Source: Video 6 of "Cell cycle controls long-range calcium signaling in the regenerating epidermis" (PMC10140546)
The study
The authors use two-photon microscopy to film calcium signalling in the basal stem cell layer of uninjured ear skin in living, anaesthetised adult mice, and test how it is regulated and what it does in the tissue.

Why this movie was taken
It is part of the tests of connexin43 (Cx43), a gap junction protein; gap junctions directly link the cytoplasm of neighbouring cells. Left panel, "Control": littermate with normal Cx43 (K14-CreER; Cx43+/+; R26-GCaMP6s). Right panel, "Cx43 cKO": conditional knockout in which tamoxifen induces deletion of Cx43 in epidermal cells (K14-CreER; Cx43fl/fl; R26-GCaMP6s). Both were filmed 5 days after tamoxifen. Green is the calcium sensor GCaMP6s; its brightness represents relative cytosolic calcium. No other marker is shown. Frames were taken every 2 s for 30 min; the printed clock (min:s) runs from 00:00 to 29:54. Playback is stated as 80× real time. Scale bar 25 µm.

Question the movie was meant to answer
Does calcium signalling in the basal layer, in space and over time, depend on Cx43, and if so, how?

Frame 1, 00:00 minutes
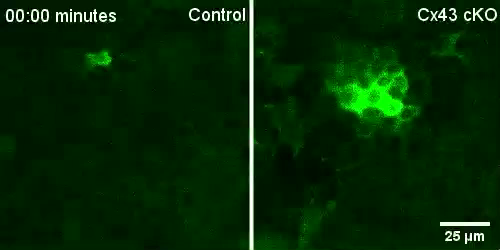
The basal layer is a sheet of tightly packed stem and progenitor keratinocytes that renews the epidermis. In such cells, cytosolic calcium is kept low and typically rises when IP3 opens channels in the endoplasmic reticulum, often with entry from outside, before pumps clear it. Neighbours can be recruited when IP3 or calcium passes through gap junctions, or when released ATP activates their purinergic receptors. Cx43 is one of several connexins in keratinocytes, so deleting it tests whether it shapes how far signals spread, how often they occur and how long they last.

At this moment most cells in both tissues are at resting calcium, their GCaMP6s barely above background. In the control, one cell-sized patch, about 12 µm across, is elevated while its surroundings stay quiet. In the Cx43 cKO, a contiguous group of roughly ten cells is elevated across about 45 µm, brightest in a central core and weaker outward. Dark round centres are probably nuclei, from which GCaMP6s is largely excluded, and they help show that several cells are involved. The gradient would fit a signal spreading from the core, but a single frame cannot show direction. Multicellular elevation is evidently still possible after Cx43 deletion, perhaps through other connexins, ATP or residual Cx43; whether its extent or duration is abnormal needs time.

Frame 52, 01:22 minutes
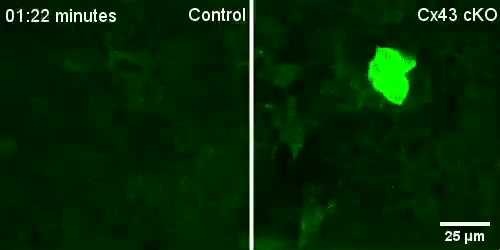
The Cx43 cKO cells clear one calcium elevation slowly, and a neighbouring group then starts another. In the first cluster the outer cells return nearly to baseline within about 12 s, while the core declines over roughly a minute. This fits a larger calcium load, continued release or slower clearance in the core, but its onset was not seen, so spread from there remains unproven. The tissue is still quiet at 01:20, and by 01:22 a patch about 24 by 30 µm is saturated, partly overlapping cells at the old cluster's edge. It probably spans several cells, though saturation hides nuclei and boundaries. Its sharp edge means the surrounding cells are not detectably recruited at this moment. Partial overlap suggests some cells had recovered enough to fire again.

In the control, the first cell is quiet within about 12 s. By 00:44 two other cells fire at nearly the same time, one about 9 µm from the first and about as strong, the other some 60 µm away at the field edge. Both are quiet by about 01:00 without visible recruitment, and the distance between them makes direct passage through a neighbour unlikely. So far the control signals are smaller and briefer, but one field of each genotype cannot yet attribute that to Cx43.

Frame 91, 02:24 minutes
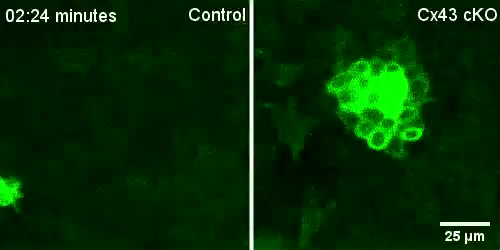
The Cx43 cKO basal cells now show calcium spreading from cell to cell, in two successive surges. The group elevated at 01:22 recruits neighbours on all sides within about 4 s, reaching about 60 by 49 µm by 01:26, and then stops growing; so its sharp edge was an early wave front, not a limit to spread. The front advances at roughly 3 µm/s and halts abruptly, as if the signal weakened below threshold or met less responsive cells. Outer cells dim by 01:42, but a second surge recruits new cells on one side by 01:48 and re-elevates dimmed ones by 02:00, reaching about 67 µm. The rim then recedes toward a still-saturated core. The first cluster's gradient may therefore have been the same late stage.

This speed would fit IP3 passing through other connexins or released ATP; the movie cannot distinguish these, or exclude residual Cx43. In ordinary mouse ear epidermis, radial calcium waves were measured at about 1 µm/s (PMC5919969), so loss of Cx43 has not visibly slowed this one. A persistently active core probably drives renewed release.

In the control, one cell-sized elevation appears by 01:58 and persists through 02:24 without visible recruitment, though the field edge may hide neighbours. Control signals are therefore not always brief.

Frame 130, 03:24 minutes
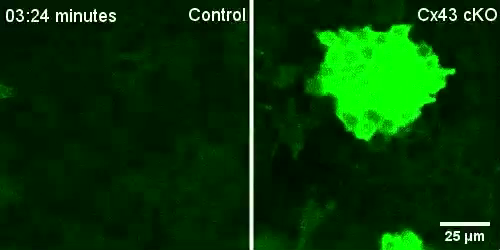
The Cx43 cKO cells keep re-firing from one neighbourhood, but each surge recruits a different set of neighbours. By 02:32 cells on one flank join while cells below stay dim. The cluster, core included, then falls until 02:58, so my earlier persistently active core was not continuously at peak. By 03:02 a surge favours the opposite flank. Its rim dims by 03:14, and from 03:18 a larger surge takes in both flanks and the nearer lower cells, reaching about 70 by 60 µm by 03:24. Those lower cells skipped two surges before responding, and the lowermost ones, which fired at 02:00, have now missed all three. This could reflect a refractory period (receptor inactivation or store refilling) or surges too weak to reach them.

A second cKO group starts by 02:32, about 22 µm across within the field, and stays elevated. Quiet cells separate it from the large cluster, so it probably arose independently.

The control's edge cell fades from 02:32 to 02:56. One or two other small edge cells rise weakly from 02:30 and fade by about 03:20, without visible spread. Multicellular recruitment clearly survives the knockout, while its duration and recurrence look greater here.

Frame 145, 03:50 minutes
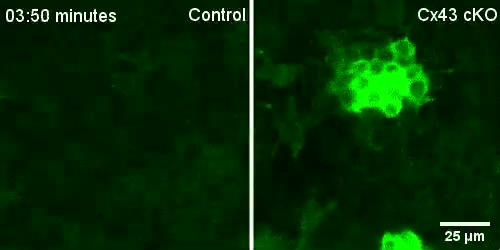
The Cx43 cKO cells are now clearing the large surge, with no new wave starting. Recovery runs from the rim inward: marginal cells dim first, the upper-left and lower cells are near baseline by 03:44, and by 03:50 about 48 by 39 µm remains elevated around a still-saturated core. Pumps returning calcium to the ER or out of the cell probably drive this. The rim could recover first because it received less IP3 or ATP and released less calcium, or because only the core is still being stimulated; saturation hides any decline there.

As the signal falls, nuclei reappear and individual cells stand out. One upper-flank cell stays bright while its neighbours fade, so adjacent cells clear at different rates and calcium is not simply equalising between them.

The second cKO group stays elevated with the same outline, recruiting no visible neighbours, so a sustained elevation does not by itself spread. The control's faint edge cell fades, leaving that field quiet.

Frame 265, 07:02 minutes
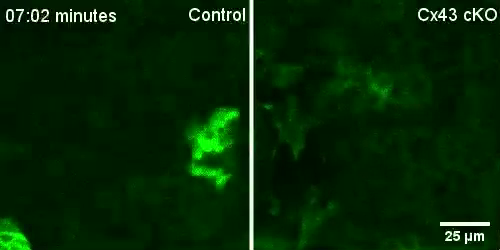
The control basal cells now produce multicellular signals too, so spread is not confined to the cKO. At 04:56 two separated cells fire, and by 05:00 the cells between them have joined a group about 26 by 28 µm, which is nearly quiet by 05:16. One small elevation then appears beside that site by 05:58 and slowly enlarges; at 07:02 almost all the earlier members fire again together with it, making an irregular group about 26 by 40 µm. A dim, cell-sized gap within it suggests uneven recruitment. A separate group at the field corner fires at 05:42 and again at 06:40. Control cells can therefore spread calcium within seconds and re-fire from the same sites, which weakens my earlier impression that their signals stay small.

In the Cx43 cKO, the large cluster clears to near baseline by 04:54. About 18 µm of its former core then fires at 05:00 and is nearly quiet by 05:26, and two cells on its flank fire from 06:24 and fade by 06:40, passing only weak signal to a neighbour. The second cKO group stays elevated for nearly four minutes, from about 02:35 to 06:15, but renewed rises near 03:56 and 05:52 show that repeated release helps to maintain it. Duration, more than cluster size, now looks like the difference worth following.

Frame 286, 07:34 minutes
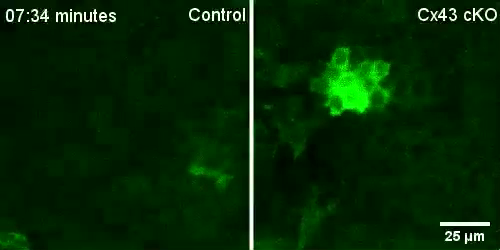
The Cx43 cKO cells fire another multicellular surge, fast to build and slower to clear. At 07:02 there is only weak signal; by 07:04 a group about 33 by 23 µm is strongly elevated, including the flank cells that had fired about 40 s earlier, and by 07:08 it spans about 44 by 34 µm. By 07:12 it has recruited roughly two more cells on its upper side. The front moves at about 1 to 2 µm/s, slower than in the first surge seen here. Recruitment then nearly stops, so the signal probably weakens or meets less responsive cells. From 07:18 rim cells recover one by one: an upper cell dims by 07:24 while its neighbour stays bright until about 07:30. At 07:34 a core about 20 µm wide is still saturated, fitting stronger or longer release there.

In the control, the multicellular group starts to fade after 07:08 and is mostly clear by 07:24, leaving one thin, weak strip; its dim gap never fires. The edge group fades too. This fits faster recovery in controls, but only one event of each kind is being compared.

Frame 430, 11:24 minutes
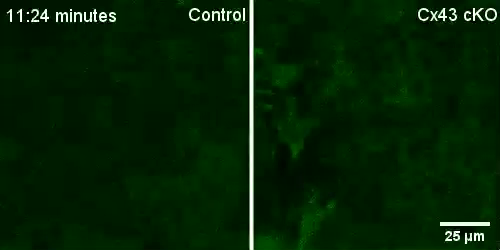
The basal cells in both tissues clear their calcium and spend most of this interval near rest, broken by a few brief episodes. In the Cx43 cKO, the saturated core is nearly at baseline by 08:12, so that surge lasted no more than about 70 s. At 08:40 one cell about 11 µm wide fires beside the recovered cluster, its neighbours quiet; its nucleus shows as it dims, and only weak signal remains by 09:06. Calcium elevation in a cKO cell need not recruit neighbours, perhaps because IP3 or ATP stays below threshold or adjacent cells are still refractory.

In the control, the corner group fires for the third time at 08:02, widens from 16 to 23 µm by 08:06, and is nearly quiet by 08:40. A separate cell farther along that edge is active from 07:50 to about 08:20, an edge cell from 08:00 to about 08:50, and one isolated small cell from 08:54 to about 09:06. A weak edge signal appears at 10:00 and is gone by 10:24.

The two multicellular episodes have broadly similar durations, and so do the single-cell ones, so slower clearance is not a constant feature of the cKO. Any difference may instead lie in repeated or sustained firing.

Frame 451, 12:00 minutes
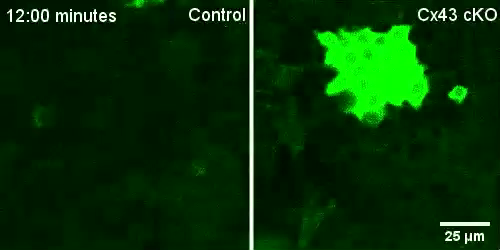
The Cx43 cKO cells fire another large multicellular surge, building about as fast as the first one seen to start. The tissue is at rest through 11:52; by 11:56 a group about 37 by 38 µm is strongly elevated, and by 12:00 it spans about 58 by 51 µm, probably around 20 cells judging by its area and the dark nuclei. The visible front therefore advances at about 2 µm/s. The first 4 s must have been faster if one cell near the middle triggered it, at least about 3 µm/s, but several cells responding together to a shared stimulus would look the same. Nuclei are masked in the saturated middle and one flank, so calcium is probably highest there, while dimmer cells on the lower rim may be just joining.

By 12:00 one cell also fires about a cell diameter beyond the cluster, across quiet tissue. Diffusing ATP could skip a less responsive cell, but independent firing is equally possible.

In the control, cells at the field edge become elevated, with two weak spots elsewhere.

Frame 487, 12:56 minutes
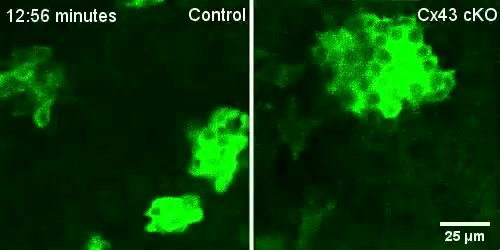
The Cx43 cKO surge recruits cells until about 12:18, then recovers. It reaches roughly 80 by 75 µm, cut off by the field edge, while its lower front slows to about 0.8 µm/s, as a thinning IP3 or ATP signal would. The dim lower-rim cells were joining late. The lowest recruits are last in and first out, nearly quiet by 12:38, probably because they were stimulated least. The core stays strongly elevated for about a minute while one flank fades. The outlying cell is mostly clear by 12:28, yet the cells between it and the cluster fired after it, so they were not unresponsive.

Control cells also recruit visibly: one weakly active cell brightens by 12:18, its neighbours fill a patch about 27 by 32 µm by 12:22, and by 12:32 the group spans 38 by 42 µm and then fades. Between 12:50 and 12:56 two more multicellular groups and a small edge patch fire almost together, separated by quiet cells, suggesting independent triggers, a diffusing signal or out-of-plane links. The larger covers the cells that fired at 04:56 and 07:02 and adds more around them, so this site keeps re-firing with a growing set. Sustained elevation is not unique to the cKO: the control's top edge cells stay elevated throughout.

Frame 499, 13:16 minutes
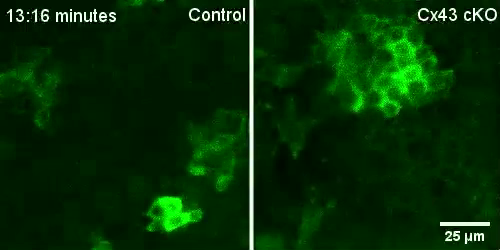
Both tissues are mainly clearing calcium, and control groups that fired almost together recover at very different rates. The larger control group falls to about half its peak by 13:04 and about a quarter by 13:16, with a few weak cells lingering at its margins. The neighbouring lower group sheds its flank cells first but keeps about three cells at roughly 80% of their peak at 13:16. Release has probably stopped in one group and continues in the other, so any shared trigger did not set how long they stayed active. The small edge patch brightens until about 13:00, then fades.

The Cx43 cKO recruits no new cells. The brightest part of its core stays saturated until about 13:04, then dims, exposing nuclei, but remains elevated 80 s after the surge was first seen. This supports longer activity at the cKO core, yet its lowest recruits cleared within about 20 s, so prolonged stimulation or release explains this better than a general failure of calcium pumping.

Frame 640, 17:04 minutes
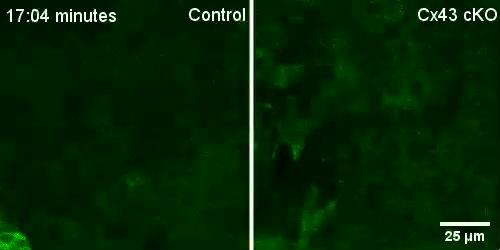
Control cells sustain and repeat calcium firing here, which further weakens duration as a clear difference from the cKO. The lower control group is recovering when nearly all its members fire again at 13:54, and by 13:58 cells on one side have joined to make a patch about 32 by 27 µm. It fades by about 14:40. Subsets of the same group then fire three more times, about two cells at 14:48, again at 15:56 and at 16:22, while their former partners stay quiet. Re-firing therefore need not recruit the same neighbours even with Cx43, perhaps because some cells are still refractory or the later triggers are weaker. The corner group also fires at 16:40, after more than eight minutes of rest, and is fading by 17:04.

The large Cx43 cKO cluster is weak by 13:54 and nearly at baseline by 15:08, with no new surge. The outlying cell that fired beside it at 12:00 fires again, alone and briefly, at 13:58. One elongated edge cell with a thin process is active from about 13:28 to 15:56 without visible recruitment. It does not simply decline: its signal rises again around 14:20 and 15:18, so repeated release or entry keeps it elevated. It borders a dark gap, perhaps beside a hair follicle, and may not be a typical basal cell.

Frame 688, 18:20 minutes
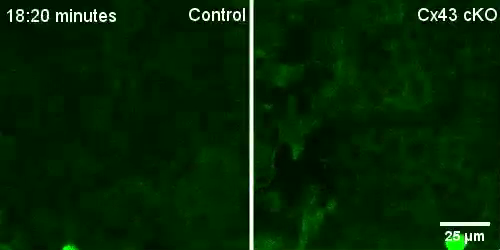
Both tissues are mostly at resting calcium, and activity is limited to isolated cells or small groups at the field edges, with no visible wave in either genotype. The control corner group was already recovering: it dims sharply by 17:16 and is quiet by 17:42.

In the Cx43 cKO, a curved cell or pair of cells bordering the dark gap fires between 17:16 and 17:28, most strongly along its gap-facing margin. It has lost most of its signal by 17:42, leaving a thin rim that is nearly at baseline by 18:08. If this is the elongated cell that stayed active for over two minutes earlier, it can also fire once and clear within about 40 s when release is not renewed, which argues against a lasting clearance defect.

A new edge cell fires in each tissue: the control cell is strongly elevated from 18:00 to 18:20, while the cKO cell rises weakly from 18:00 and then jumps to saturation by 18:14. Neither visibly recruits neighbours, though any outside the field would be missed. Local firing without spread therefore occurs with or without Cx43.

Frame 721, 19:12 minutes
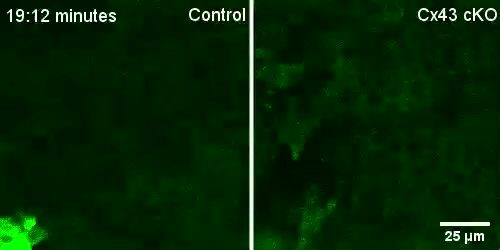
Control cells at the field corner fire at 19:08, and by 19:12 they have recruited outer neighbours to form a group about 23 by 17 µm. Only the corner cells, about 16 µm across, are elevated at first; the outer cells join within 4 s and stay weaker, probably because less IP3 or ATP reaches them. The signal therefore spreads inward from the corner, although its true origin may lie beyond the field. The corner cells are those that fired several times before, so this site stays responsive. The single control cell that fired earlier along this edge had mostly faded before the group appeared and is not part of it, so it is unlikely to be the direct trigger.

The two isolated edge cells have similar time courses, offset by about 20 s. The control cell loses most of its signal by 18:26; the Cx43 cKO cell, which peaked later, is still saturated then, shows its nucleus as it dims by 18:46, and is close to baseline by 19:02. Each stays above half its peak for roughly half a minute, and neither visibly recruits neighbours, so this pair shows no effect of Cx43 on duration. Beside the cKO's dark gap, a small cell brightens weakly at 18:26 and soon fades.

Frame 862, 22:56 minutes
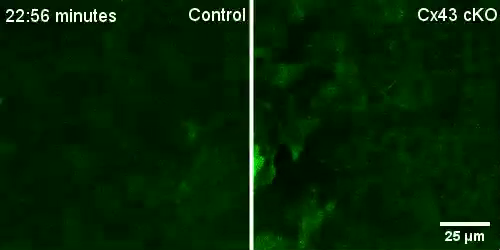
Calcium signalling is now mostly confined to single cells, and control cells can hold it for a long time without spread. The control corner group falls to weak signal by 19:50, re-fires from 20:02, recruits its outer neighbours again by 20:12, and is nearly quiet by 21:04. Elsewhere, one control cell is moderately elevated from 20:24 until about 22:45, with small rises and falls that suggest repeated release or entry. A second small cell rises weakly at 20:44, peaks near 21:08 and fades by 22:14. A third fires at 21:06 and within 4 s an adjoining cell joins, a visible one-cell recruitment; the recruit fades by 21:30, whereas the first cell stays active, re-brightening near 22:16, until about 22:40. Recruitment can therefore stop after one step even with Cx43 present, and the cell that fires first can stay active much longer than the one it recruits.

In the Cx43 cKO, the edge cell seen at 18:20 re-fires at about 19:28, shows its dark nucleus as it dims, and is off by 20:02. Edge cells beside the dark gap then fire in turn: one from 21:10 to about 22:00, a curved gap-lining cell from about 22:10 that is strong again at 22:40, and a neighbouring edge cell still strong at 22:56. That could be slow local signalling or independent firing. The former wave-producing cluster stays quiet, so cKO surges are episodic.

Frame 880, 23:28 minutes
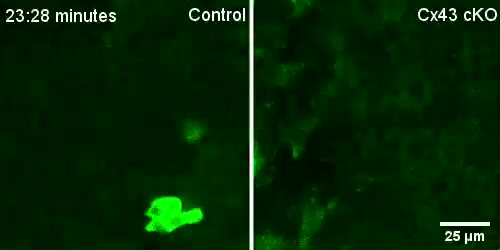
Control basal cells return to multicellular firing, showing that their recent single-cell phase was a lull. A contiguous group goes from rest at 23:20 to about 23 by 19 µm at 23:24 and 30 by 19 µm at 23:28, near saturation, as cells on one flank join. That step, about 7 µm in 4 s, is visible recruitment at roughly 2 µm/s, although the first cells could still have shared a stimulus. The outline nearly matches the lower control group of 12:56, so the same cells have become responsive again after a long quiet period.

The faint control cell seen at 22:56 fades by 23:12, then re-fires weakly from 23:18, just before the group appears. About 25 µm or more of quiet tissue separates them, so released ATP could link them, but independent firing is equally plausible.

In the Cx43 cKO, one top-edge cell or small group fires between 22:56 and 23:02 and is weak by 23:28, an episode of roughly 20–30 s. The left-edge cell declines gradually while its curved neighbour fades by 23:12. No spread from either is visible, so knockout cells can also clear fairly quickly, and prolonged elevation is not obligatory.

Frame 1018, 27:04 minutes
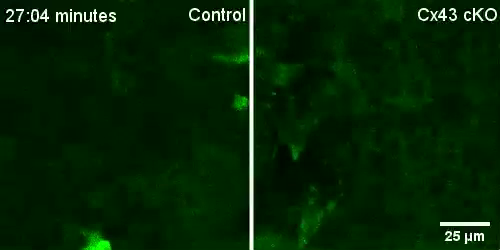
Control basal cells keep signalling, and the group seen at 23:28 fires again, but with only part of its membership. It recovers unevenly, its flank cells dimming first and nuclei reappearing by 24:02, and is faint by 24:38. At 25:06 about half of it re-fires, a few more former members join by 25:16, and it is quiet by 25:36. The second firing covers roughly 70% of the earlier area and lies wholly inside it, leaving out the outer part of one flank; those cells may still have been refractory, or the trigger was weaker. The core members regained responsiveness within about 100 s. Stable coupling or shared sensitivity could preserve this core set.

Nearby, two different control cells are active at 24:38 and 25:16, about 16 µm apart, either in slow relay or independently. From about 26:20 an edge group at least 28 µm wide and a separate cell fire; both have weakened by 27:04. A lower-edge patch meanwhile enlarges to about 15 µm, probably recruiting a neighbour.

In the Cx43 cKO, the curved gap-lining cell re-fires by 23:52 and is faint by 24:12, and another edge cell beside the gap is briefly active near 24:30. The former wave-producing cluster stays quiet, so its large surges remain confined to the first half of the recording.

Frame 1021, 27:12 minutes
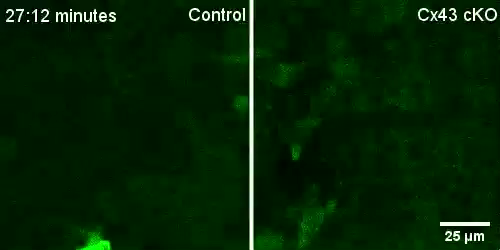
Control cells are at different stages of calcium handling: those along one field edge are clearing, while the lower-edge patch stays active. The remaining strip of the edge group dims by 27:08 and is nearly at baseline by 27:12. The separate cell has been losing signal steadily since about 26:30; it is still at nearly half its peak at 27:08 and falls to a weak signal within this interval. Its elevation therefore lasted at least about 40 s without any visible second rise. The staggered recovery suggests that each cell's own release and pumping set when its calcium fell, even with Cx43 present.

The lower patch remains saturated at the field edge, and its brightest part widens by a few micrometres, less than a cell. Calcium could be rising in a partly recruited neighbour, but no new cell is clearly added. Continued release or entry probably sustains it.

No Cx43 cKO cell visibly fires; the faint cells around the dark gap hold their low signal, so this tissue remains in its lull.

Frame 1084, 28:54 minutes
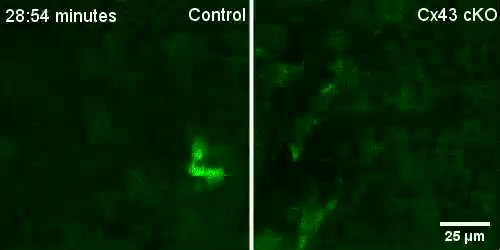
Control basal cells keep firing in small groups at new sites, and two of them show recruitment. The lower-edge patch dims by 27:28 and is off by 28:18. Meanwhile one control cell rises weakly by 27:28 and an adjoining cell joins by 27:44; the second is nearly quiet by 28:18, while the first stays weakly elevated until about 28:34. One cell step within 16 s would fit local IP3 transfer or ATP near threshold.

About 45 µm away, one cell fires at 27:52 and within 4 s about two neighbours join, making a group about 18 by 21 µm in which a dark nucleus is clear. One cell remains by 28:18 and is faint by 28:34, a faster recovery than the weaker first cell's. Signal strength therefore does not predict duration. At 27:52 the single edge cell active at 26:30 also fires again, for less than about 8 s, so one cell can produce a long and then a very short event.

By 28:54 an L-shaped group about 18 by 20 µm, probably two or three cells, fires directly next to the faded pair. Delayed local relay is possible, but so is independent firing.

In the Cx43 cKO, only one small spot above the dark gap brightens weakly, and no spread is visible.

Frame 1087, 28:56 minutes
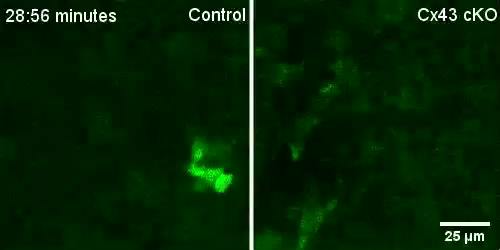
Control basal cells are recruiting a neighbour: at the far end of the L-shaped group's lower arm, a cell about 8–9 µm across goes from weak signal at most to saturation within 2 s. Local spread from the arm would fit this, at up to roughly 4 µm/s, comparable to the fastest front estimated in the cKO. However, a shared stimulus or a rise already under way could look the same.

The new cell is brighter than the cells beside it. Calcium simply leaking in from them would be diluted, so the cell is probably releasing its own ER calcium after IP3 or ATP reaches it, although GCaMP6s level may also differ between cells. Recruitment is uneven: a patch below the L's corner and another opposite its upper arm brighten only faintly, and may be starting to respond, while the upper arm stays at a similar level.

The Cx43 cKO cells show no new firing.

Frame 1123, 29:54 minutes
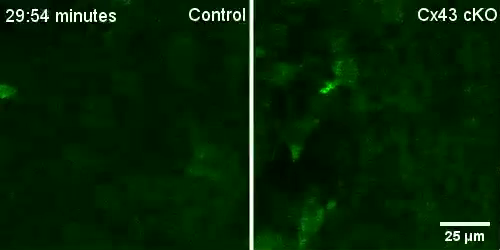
Control cells clear the L-shaped group, and the cell recruited last is not the last to recover. The far-end cell dims by 29:06, rises once more at 29:12 and is almost quiet by 29:26, while the corner cell remains weakly active until about 29:44. The late recruit probably received a shorter or weaker stimulus. The two patches that I thought might be starting to respond rise only weakly and fade by about 29:10, so recruitment stopped there. A control edge cell about 105 µm away is active by 29:20 and stays so without visible spread.

In the Cx43 cKO, the spot above the dark gap develops into a full event: it rises gradually, saturates by about 29:16 and dims only by 29:54. An adjoining cell brightens weakly by about 29:36, perhaps slow, subthreshold recruitment.

Across the recording, cells fire and recruit neighbours with or without Cx43, and in both tissues the same sites re-fire. The cKO concentrated its large surges in one neighbourhood and in the first half, whereas control firing was divided among several smaller sites and continued to the end. This could mean Cx43 distributes signalling across the tissue, but one field per genotype cannot establish it.

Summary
Basal keratinocytes keep cytosolic calcium low. In such cells, pulses typically come from ER release and sometimes entry; gap-junction transfer of IP3 or calcium, or released ATP, can recruit neighbours. GCaMP6s shows single-cell firing, multicellular spread and recovery in both genotypes.

The Cx43 cKO has an active group at 00:00, then repeated surges from one neighbourhood at 01:22–03:50, 07:04 and 11:56. Fronts move at up to roughly 3 µm/s (01:22–01:26). The last surge recruits cells until about 12:18, reaching roughly 80 by 75 µm. Rim cells usually clear first, while core cells often stay high for about a minute. The cluster nears baseline by 15:08 and never surges again; later events are small, mainly beside the dark gap.

Control cells fire singly or in smaller groups from several sites, many repeatedly: the corner at 05:42, 06:40, 08:02, 16:40, 19:08 and 20:02; the side group at 04:56, 07:02 and 12:54; and the lower group at 12:54, 13:54, 23:24 and 25:06, with smaller subsets between. Recruitment is seen directly at 12:18–12:32 and 21:06–21:10. Some cells stay active for a minute or more. Pumps probably restore resting calcium.

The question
The movie answers this partly. Cx43 is not visibly required for firing, rapid spread or clearance: cKO cells recruit many neighbours (01:22–02:00, 11:56–12:18). Residual Cx43, other connexins or ATP could carry this.

Spatially, a similar share of each field becomes active at some time, about 28% in control and 32% in cKO. However, nearly nine-tenths of the cKO's active area is one contiguous patch, whereas the control's is divided among about ten. In time, an active position is typically elevated for about 115 s in total in the cKO and 35 s in the control. Almost all cKO activity falls in the first half, while the control keeps firing. This suggests that without Cx43 signalling becomes more clustered and persistent, and that Cx43 helps distribute it. The evidence is limited: large, minutes-long clusters also appear in this study's other control recordings, and normal mouse ear shows radial waves lasting about 90 s (PMC5919969). Cluster size or duration alone therefore does not mark the knockout, and one field per genotype without a deletion readout cannot establish causation.

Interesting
1. Control groups reuse core members but vary their edges: almost all cells of the 04:56 group fire at 07:02 and again at 12:54 in a larger set, and the lower group's outline at 12:56 nearly recurs at 23:28, then only in part at 25:16. The recurrence is clear, its cause uncertain: stable coupling or shared sensitivity. Day-long tracking, dye transfer and single-cell IP3 uncaging could separate these.

2. The cKO hotspot surges repeatedly, then stops for the second half. Local stimulation may have ended, or cells may have become refractory; this is speculative, and chance is possible. A control corner group resumed after more than eight minutes of rest. Repeated filming, a cell-cycle reporter and an ATP sensor would test it, with uncaged IP3 during the lull to probe responsiveness.

3. Neighbours recover independently: in the cKO, one flank cell stays bright at 03:50, and control groups firing nearly together clear differently by 13:16. I am fairly confident of this. Cell-specific release or pumping probably dominates over calcium equalisation. Combined ER and cytosolic calcium sensors, with SERCA or IP3-receptor inhibition, could distinguish them.

